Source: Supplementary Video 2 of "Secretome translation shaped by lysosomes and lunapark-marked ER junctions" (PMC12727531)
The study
The authors follow single messenger RNAs that encode secretory and membrane proteins in living cultured human cells, and ask where in the cell and under what conditions these mRNAs are translated.

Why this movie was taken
It is the untreated case of a tracking experiment in U-2 OS cells; a companion movie shows cells given puromycin, a translation inhibitor. The mRNA, SiT-EGFP, encodes part of a Golgi membrane protein (sialyltransferase) fused to EGFP, and carries MS2 loops bound by a fluorescent coat protein. Yellow is the endoplasmic reticulum (ER), marked by SNAPf-Sec61β. The dots are not raw fluorescence: they are tracked mRNA positions redrawn by computer with a slight blur and laid over the ER image. Each track is coloured by its mean squared displacement over 1 s: green (may look cyan) below 0.055 µm², magenta above. Only tracks longer than about 10 steps were classified. Single panel, spinning-disk confocal. The printed clock runs from 0 to 60 s over 61 frames, about 1 s apart. Scale bar 5 µm.

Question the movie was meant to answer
How do individual mRNAs of this kind move in an untreated cell, and where do slower and faster ones lie relative to the ER?

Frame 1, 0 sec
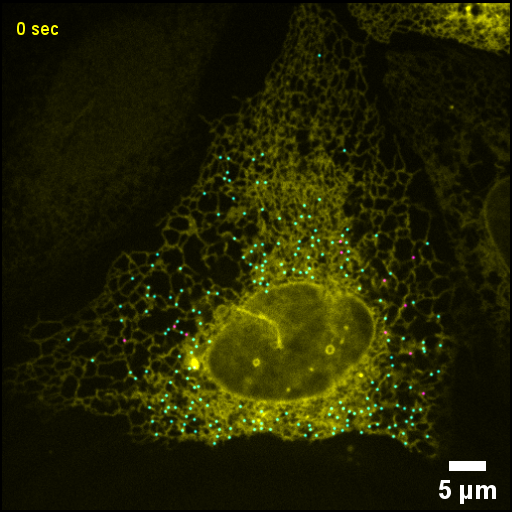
This U-2 OS cell makes a Golgi membrane protein on its ER, a single membrane system continuous with the nuclear envelope and marked by SNAPf-Sec61β. It is dense around the nucleus and opens into tubules joined at junctions toward the edges; the line and small rings across the nucleus are probably envelope infoldings. From other work, once a ribosome on an mRNA like SiT-EGFP exposes the signal-anchor, SRP brings the complex to a Sec61 translocon. Nascent chains threaded into the membrane then tether the mRNA, which should move slowly with the ER, whereas an untethered mRNA should diffuse faster through cytosol. The experiment tests this by tracking single mRNAs, with puromycin as the comparison.

In this untreated cell, the slow class dominates: a couple of hundred slow mRNAs against about a dozen fast ones. Slow mRNAs crowd the dense ER beside the nucleus and thin out along peripheral tubules, with only one near the far tip of the cell. Several fast ones lie in the more open network flanking the nucleus. This suggests widespread tethering, probably by translation, but overlap on dense ER could be chance, and the track-length cutoff may miss fast mRNAs that quickly leave focus.

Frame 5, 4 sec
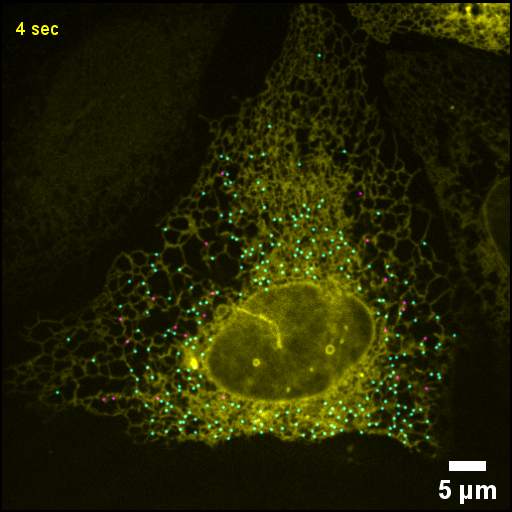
The slow mRNAs stay with the stretch of ER where they started, as expected if nascent chains anchor them. The lone mRNA in the far tip and those on the thin tubules at one side have barely shifted in 4 s, while the ER keeps its overall layout. Holding position on sparse tubules is better evidence of attachment than overlap on dense ER.

The fast class is not necessarily freely diffusing. Several fast mRNAs flanking the nucleus remain within roughly half a micrometre of their starting points, whereas untethered mRNAs in other cells often cover a micrometre or more in that time. These may be loosely held, confined between membranes, or riding moving tubules.

Fast tracks double from eleven to about twenty, mostly in the open network, while two above the nucleus disappear by 4 s. Slow tracks rise too, from about 200 to 250. Because colour describes each track and both classes grow together, the newcomers probably reflect tracks starting, not mRNAs being released.

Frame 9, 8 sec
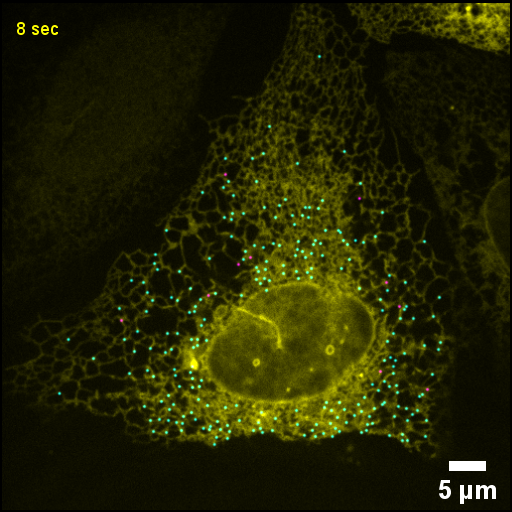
The SiT-EGFP mRNAs on sparse ER continue to behave as if anchored. The lone mRNA in the far tip, and the three spread along the thin tubules on the opposite flank, remain within about 0.3 µm of their 4 s positions. Eight seconds is long for chance contact, so attachment, probably through nascent chains in the membrane, is the better reading.

The fast class falls from about twenty to about ten, while the slow class stays near 240. Two fast mRNAs on a peripheral tubule drop out one after the other without first travelling away, and new ones appear beside the dense ER above the nucleus. This rise and fall fits track turnover better than a cell-wide change in tethering. To the right above the nucleus, a slow track starts almost where a fast one ended. The same mRNA may have been captured, or simply re-tracked near the threshold. Several surviving fast mRNAs shift less than a micrometre, as slow diffusion along the membrane would allow, so this alone does not show that they are confined.

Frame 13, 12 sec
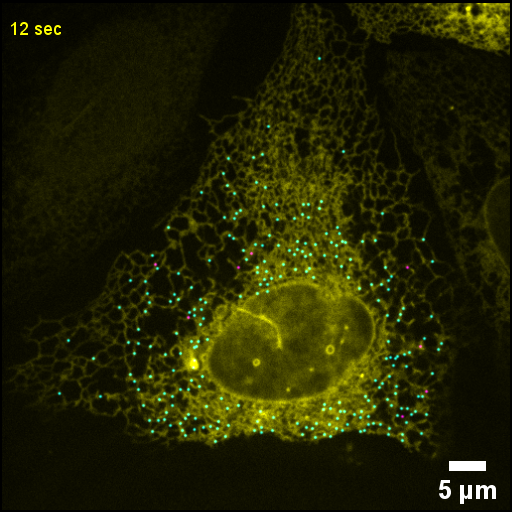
The sparsely placed SiT-EGFP mRNAs are still held to the ER. The lone mRNA in the far tip has shifted only about 0.3 µm since 8 s, and the three on the thin tubules of the opposite flank are almost motionless. In other mammalian cells, ribosomes add roughly 2 to 6 amino acids per second (PMC13090027), so making one such protein probably takes a minute or more. A nascent chain in the membrane could therefore hold an mRNA throughout these 12 s, and successive ribosomes could renew the hold.

Fast mRNAs remain rare, at about eight. Two beside the dense ER above the nucleus, and one on the opposite flank, move only about 0.3–0.6 µm over the interval. That is little for an untethered mRNA, but slow diffusion along the membrane would cover it. In the sparse network far to the left of the nucleus, a fast track now lies within 0.2 µm of where a slow mRNA sat at 8 s. This is probably local loosening, tubule motion or re-tracking near the threshold, since no mRNA is seen leaving the ER there.

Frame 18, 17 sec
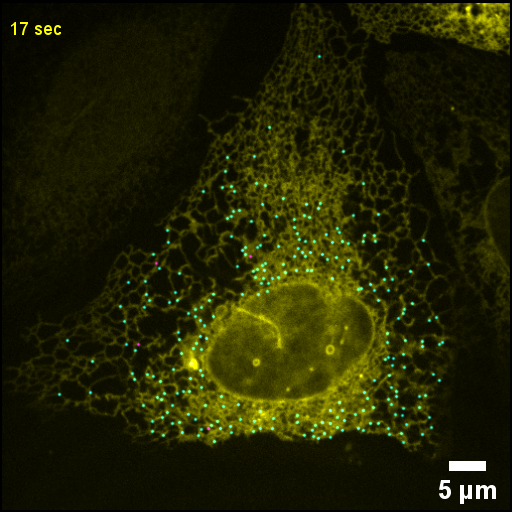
The cell still holds most SiT-EGFP mRNAs on its ER while the fast class shrinks from about eight to four. The lone far-tip mRNA and the three on the thin flank tubules again shift by only about 0.2–0.4 µm. Nearby on that sparse network, a slow mRNA ends at 12 s and one starts about 1.2 µm away three seconds later, with none tracked between. It may be a different mRNA, or one that slid along the membrane or rode a tubule unseen.

Fast mRNAs on the right flank drop out one by one with little displacement, and slow mRNAs lie very close to two of those sites by 17 s. New capture is possible, but tracks crossing the mobility threshold explain this equally well. One fast mRNA above the nucleus persists throughout within about 0.5 µm, reinforcing the case for restraint. Along the lower margin, two fast mRNAs about 2 µm apart coexist at 15 s. One then ends and the other stays within about 0.2 µm, so no mRNA moves freely there.

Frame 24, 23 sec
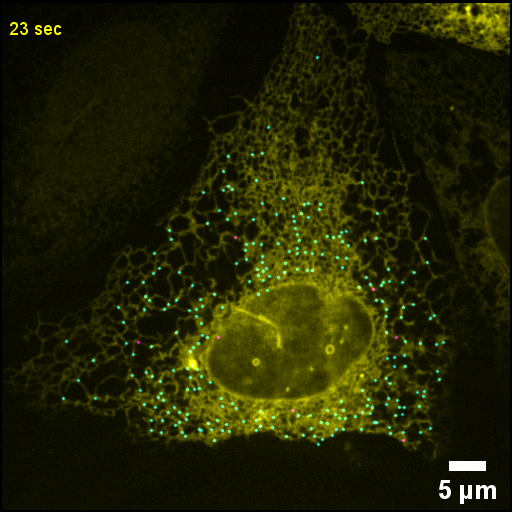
The ER still holds most SiT-EGFP mRNAs, but some probably change place along it. On the sparse left-flank network, two slow mRNAs on the lower tubules end about 0.8–1 µm away in roughly the same direction over 6 s, while two above them barely move. A third, on the upper edge of the same mesh, stays put from 18 s, and the tubules around the two shift far less than they do, so carriage by tubules is not the likely cause. Sliding along the membrane could explain it. So could different molecules, since one shift falls within a single second and the other spans about three seconds with no mRNA tracked. The lone far-tip mRNA moves only about 0.3 µm.

Fast mRNAs rise from four to about seven, still a small minority. Two on the right of the nucleus and one on its left each end about half a micrometre from their start after 3–4 s. Their frequent small steps add up slowly, as expected for loosely held mRNAs diffusing along membrane rather than through open cytosol. By 23 s a fast mRNA also lies on or just inside the nuclear outline. It could be at the envelope, inside the nucleus before export, or in cytoplasm overlapping it; this optical section cannot decide.

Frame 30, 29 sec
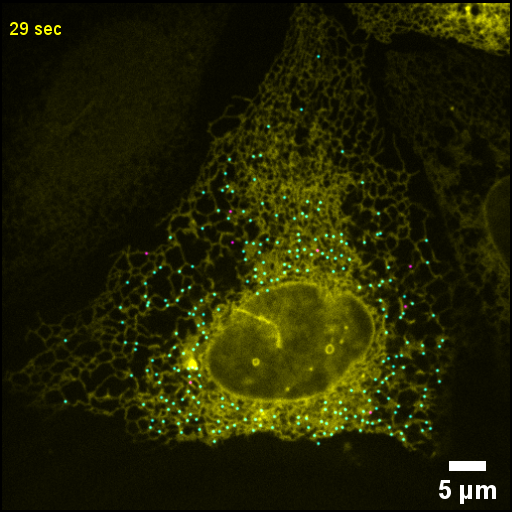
The ER keeps holding most SiT-EGFP mRNAs, about 245 slow against eight fast ones, while its thin tubules remodel. At the upper-left margin, a new tubule sprouts from a peripheral mesh by 25 s and reaches about 2 µm by 29 s, its tip bending but still free, so no new loop has closed. Such growth could carry attached mRNAs outward, but none lies on this sprout.

On the far-left network, only two of five slow mRNAs remain by 29 s. None is seen escaping, so loss from focus or failed detection is as likely as release. Two slow mRNAs also appear in the sparsely occupied upper ER, with no visible source.

One fast mRNA beside an ER gap persists throughout yet drifts only about 0.8 µm, and one on the right flank stays within half a micrometre before its track ends: more slow motion. The fast track at the nuclear outline ends after about 2 s with almost no displacement, so it gives no evidence of nuclear export.

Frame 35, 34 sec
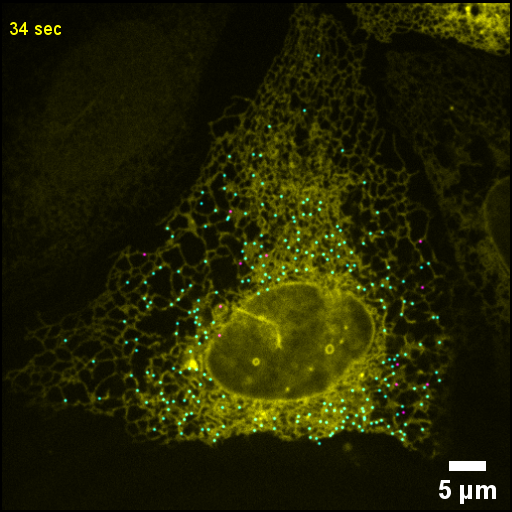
Most SiT-EGFP mRNAs stay bound to their stretch of ER: the far-tip mRNA, the three nearest it in the upper network and two on the far-left tubules each end within about half a micrometre of their 29 s positions. For those upper mRNAs, this makes chance overlap with a moving network less likely.

The fast class rises from about eight to twelve, with half now in the open ER right of the nucleus, including four near the lower flank. New tracks explain this without mass release, since slow mRNAs still number about 240. Two fast mRNAs left of and above the nucleus shift less than half a micrometre in 5 s, again suggesting restraint.

On the far-left tubules, a fast mRNA appears by 31 s and advances about half a micrometre by 33 s; at 34 s a slow one lies another half micrometre further in the same direction. This could be one mRNA becoming more firmly anchored, probably through a nascent chain, but re-tracking near the threshold or a different mRNA fits equally well.

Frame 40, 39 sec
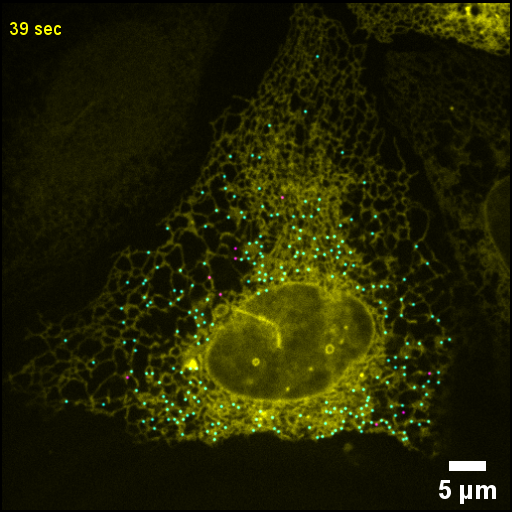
Most SiT-EGFP mRNAs remain anchored to the ER: the far-tip mRNA and the three nearest it shift by at most about 0.3 µm, as do three on the far-left tubules. A fourth there ends about 1 µm along, so local tubule motion or sliding in the membrane is more likely than release.

Fast mRNAs fall from twelve to about nine, and their distribution changes. The group at the lower right flank thins out, though one member stays within about 0.3 µm throughout. Five now lie above and to the left of the nucleus, three or four of them bordering ER gaps. Tracks starting and ending explain this without any cell-wide change in tethering.

At the nuclear rim, one fast mRNA barely moves for 4 s before its track ends, so it is restrained, probably at the envelope or adjoining ER. Just above it, a fast mRNA at a small ER ring ends at 36 s, and another appears about 2.6 µm away at 37 s. Continuous tracks here rarely step more than about 0.5 µm in a second, so a different mRNA is more likely than a free jump.

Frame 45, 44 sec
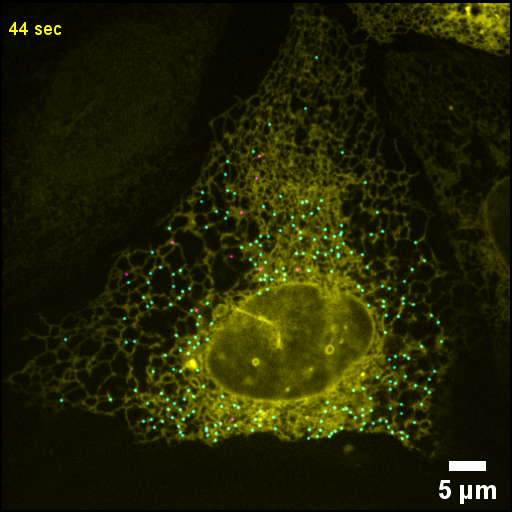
The ER still holds most SiT-EGFP mRNAs, about 225 slow ones, but those on its thin tubules are not rigidly fixed. The far-tip mRNA moves only about 0.2 µm and one far-left mRNA hardly at all. Two others on the lower far-left tubules end about 0.7 and 1.2 µm away in roughly opposite directions, if they are the same molecules. Opposite directions argue against a common drift there, so separate local tubule movements or sliding in the membrane are more likely.

Fast mRNAs number about ten, now mostly above and left of the nucleus, with none on the right flank. The last fast mRNA at the lower right barely moves before its track ends. One beside the large ER gap persists throughout within about 0.7 µm, and one on a left-margin tubule stays put for 3 s. This again suggests slow or restrained motion, and track turnover explains the redistribution without regional loss or gain of tethering.

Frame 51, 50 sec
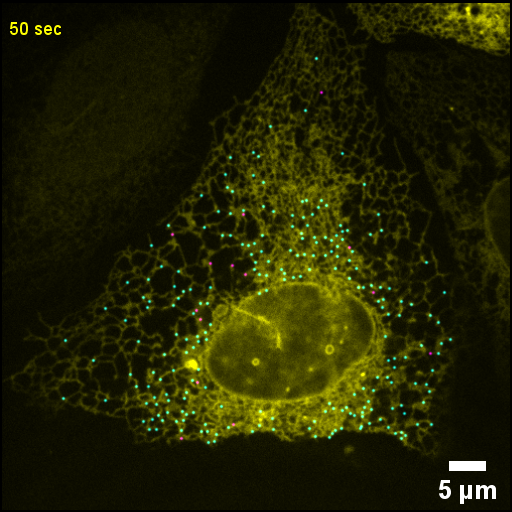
The ER still anchors most SiT-EGFP mRNAs, with about 225 slow ones. The far-tip mRNA and the three nearest it each shift by at most about 0.3 µm, and one far-left mRNA hardly moves. A fast mRNA now also appears in the sparsely occupied upper ER.

Fast mRNAs rise from ten to about fourteen and return to the right side of the nucleus, so their absence there at 44 s was probably track turnover. Two of these newcomers each stay within about half a micrometre for 2–3 s, and one left of the nucleus barely moves for all 6 s: slow motion again.

On the left-margin tubules, one fast mRNA leaves a three-way junction and creeps steadily about 1 µm along the tubule beyond it, while the junction itself stays in place. It therefore moves along the membrane rather than being carried by the tubule, probably as its nascent chain and translocon diffuse in the bilayer, so a fast track need not mean release. Beside the large ER gap, another fast mRNA shifts about 1 µm between 46 and 47 s as the thin strand beside it changes shape. It lies on ER both times, so a tubule swing or replacement fits better than detachment.

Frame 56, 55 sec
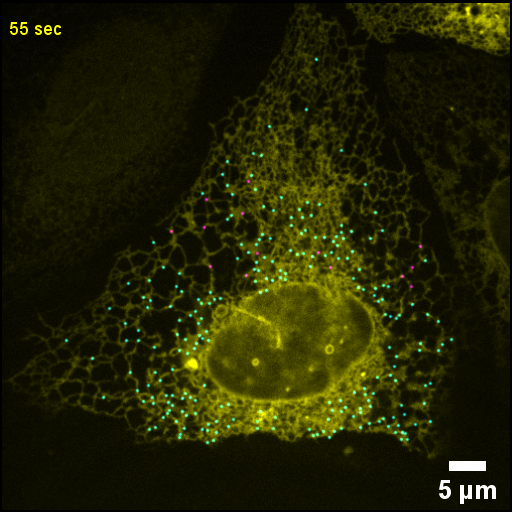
The ER still holds most SiT-EGFP mRNAs, with about 230 slow ones. The far-tip mRNA and the three nearest it each shift by at most about 0.4 µm. One lower far-left mRNA barely moves until 54 s, then disappears without travelling away, so it more likely left focus or went undetected than was released.

Fast mRNAs stay at about fourteen but now all lie above the nucleus or on the flanks above its midline. Those beside and below the nucleus drop out, while four gather on the open upper-right network. Two of these move less than about half a micrometre in 4 s. Four fast mRNAs left of the dense ER also stay within about half a micrometre for all 5 s. Loose tethering or local membrane motion fits this better than free diffusion.

Two or three newcomers lie on dense ER above the nucleus, so the fast class is not confined to open network. Track turnover probably explains the redistribution, without a regional change in tethering.

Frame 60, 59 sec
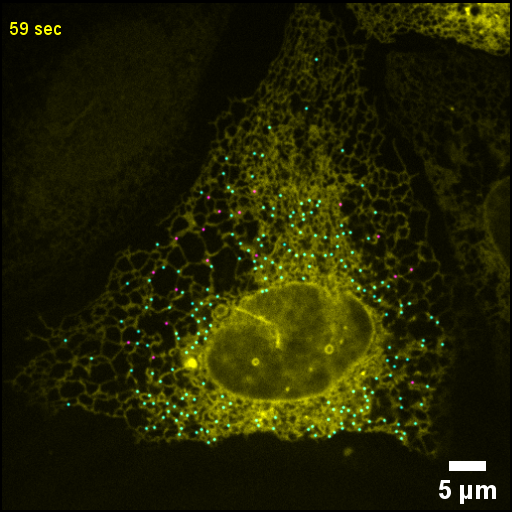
The ER still holds most SiT-EGFP mRNAs after almost a minute: the far-tip mRNA and the three nearest it shift by at most about 0.2 µm. Slow mRNAs fall from about 230 to 200, but none is seen escaping. Tracks starting this late are too short to classify, so the fall probably reflects the recording ending rather than release. Tethering this durable fits polysomes, in which successive ribosomes probably renew the membrane hold, but only puromycin can show that translation is required.

Fast mRNAs rise from fourteen to about eighteen, with five new tracks starting one after another in the open network left of the nucleus. Several stay within about half a micrometre over 2–3 s, and one begins within about 0.4 µm of where a slow mRNA lay. This looks like loosely held mRNAs near the mobility threshold, or moving tubules, rather than release. The two fast tracks on dense ER above the nucleus end without travelling away.

A slow mRNA appears on the lower far-left tubules by 58 s. Arrival into focus or delayed detection explains it as well as new capture.

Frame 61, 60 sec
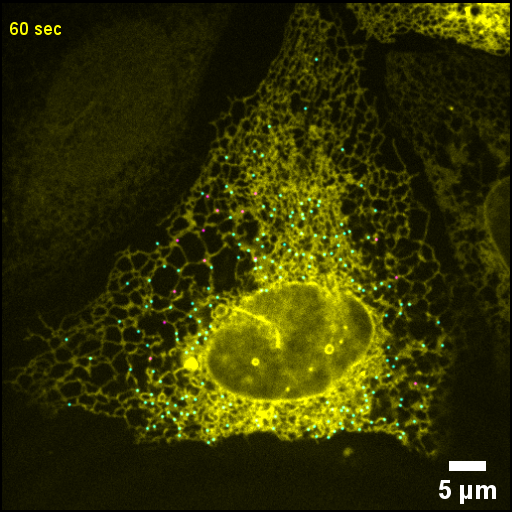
The ER still holds most SiT-EGFP mRNAs in place in this last second. The far-tip mRNA does not measurably move, and the two nearest it, plus three on the far-left tubules, shift by no more than about 0.25 µm.

Fast mRNAs drop from about eighteen to fourteen. Some slow mRNAs disappear too and none is seen leaving, so tracks ending explains this better than capture. The remaining fast mRNAs step only about 0.1–0.55 µm in one second, straddling the roughly 0.23 µm set by the threshold. Freely diffusing mRNAs in other human cells typically step further, so many of these are probably loosely tethered or carried by tubules, although tracking may lose the most mobile ones.

The Sec61β signal brightens everywhere at once, neighbouring cells included, so this is imaging, not ER expansion.

Over the minute, slow mRNAs dominate and stay with the ER, while the few fast ones lie mostly on open network. Whether translation holds them needs the puromycin comparison.

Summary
This U-2 OS cell holds most of its SiT-EGFP mRNAs on its ER. From other work, ribosomes on such an mRNA dock at translocons, and their nascent chains tether the mRNA to the membrane. From 0 to 60 s, about 180 to 255 slow mRNAs at a time lie on ER around the nucleus and, more sparsely, on peripheral tubules. The rise in the first seconds and fall in the last ones come from the track-length cutoff. The lone far-tip mRNA, and two on the upper far-left tubules, appear to persist all minute, ending only about 0.3–0.7 µm from where they began.

Anchored mRNAs still travel. Over 44–50 s one creeps about 1 µm along a tubule while the junction it left stays in place, so mRNAs can slide along the membrane. Apparent 1 µm shifts on the lower far-left tubules (23 and 44 s) exceed the movement of the ER around them, though identities there are uncertain.

Fast mRNAs vary from four (17 s) to about twenty (4 s), on average 5% of those drawn. Four in five end within 0.6 µm of where their track began. The one large apparent jump (36–37 s) is more likely two different mRNAs, and the 1 µm shift at 46–47 s starts and ends on ER.

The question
In this cell most mRNAs move slowly and follow the ER, on dense ER near the nucleus and on thin tubules alike. On the sparse network about 88% of slow mRNAs and 80% of fast ones lie on a tubule, against 38% of nearby control positions, so the fast class too is mostly on ER. Mean squared displacement at 1 s averages about 0.03 µm² for slow and 0.09 µm² for fast tracks. It grows linearly for the fast ones, which fits slow diffusion (about 0.02 µm²/s) rather than confinement. In HeLa cells, secretory mRNAs on the ER were defined by diffusion below 0.06 µm²/s (PMC9217131).

In the companion puromycin cell about 92% of mRNAs are fast, averaging 0.34 µm² at 1 s, and only a third lie on tubules. Loss of translation therefore goes with loss of both slowness and ER contact, as nascent-chain tethering predicts. This is one cell per condition, the cutoff may hide the most mobile mRNAs, and colour does not record switching within a track.

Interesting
The upper ER toward the far tip carries over ten times fewer mRNAs per ER area than the ER nearer the nucleus, from 0 to 60 s. mRNA supply, or ER domains favoured for translation, could explain this. I am confident of the pattern here, but not of its cause. Normalise mRNA density to ER area in many cells, and image translation sites together with a uniformly distributed mRNA.

The fast mRNAs here move about four times less, in mean squared displacement, than those released by puromycin, and they stay on tubules. They could be mRNAs held by few ribosomes, or the upper tail of the tethered population near the threshold. I am confident they are not like released mRNAs, but not which of these they are. Track mRNAs while labelling nascent chains, and compare step sizes with ribosome number.

Slow mRNAs cover only about 0.4 µm in 30 s, yet one fast mRNA slid about 1 µm along a fixed tubule in 6 s. The membrane tether may let polysomes diffuse, with speed set by how many translocons they engage. My confidence is moderate, since this is one clear case. Image mRNA and ER together at higher speed, measure motion along and across tubules, and vary coding length or ribosome load.

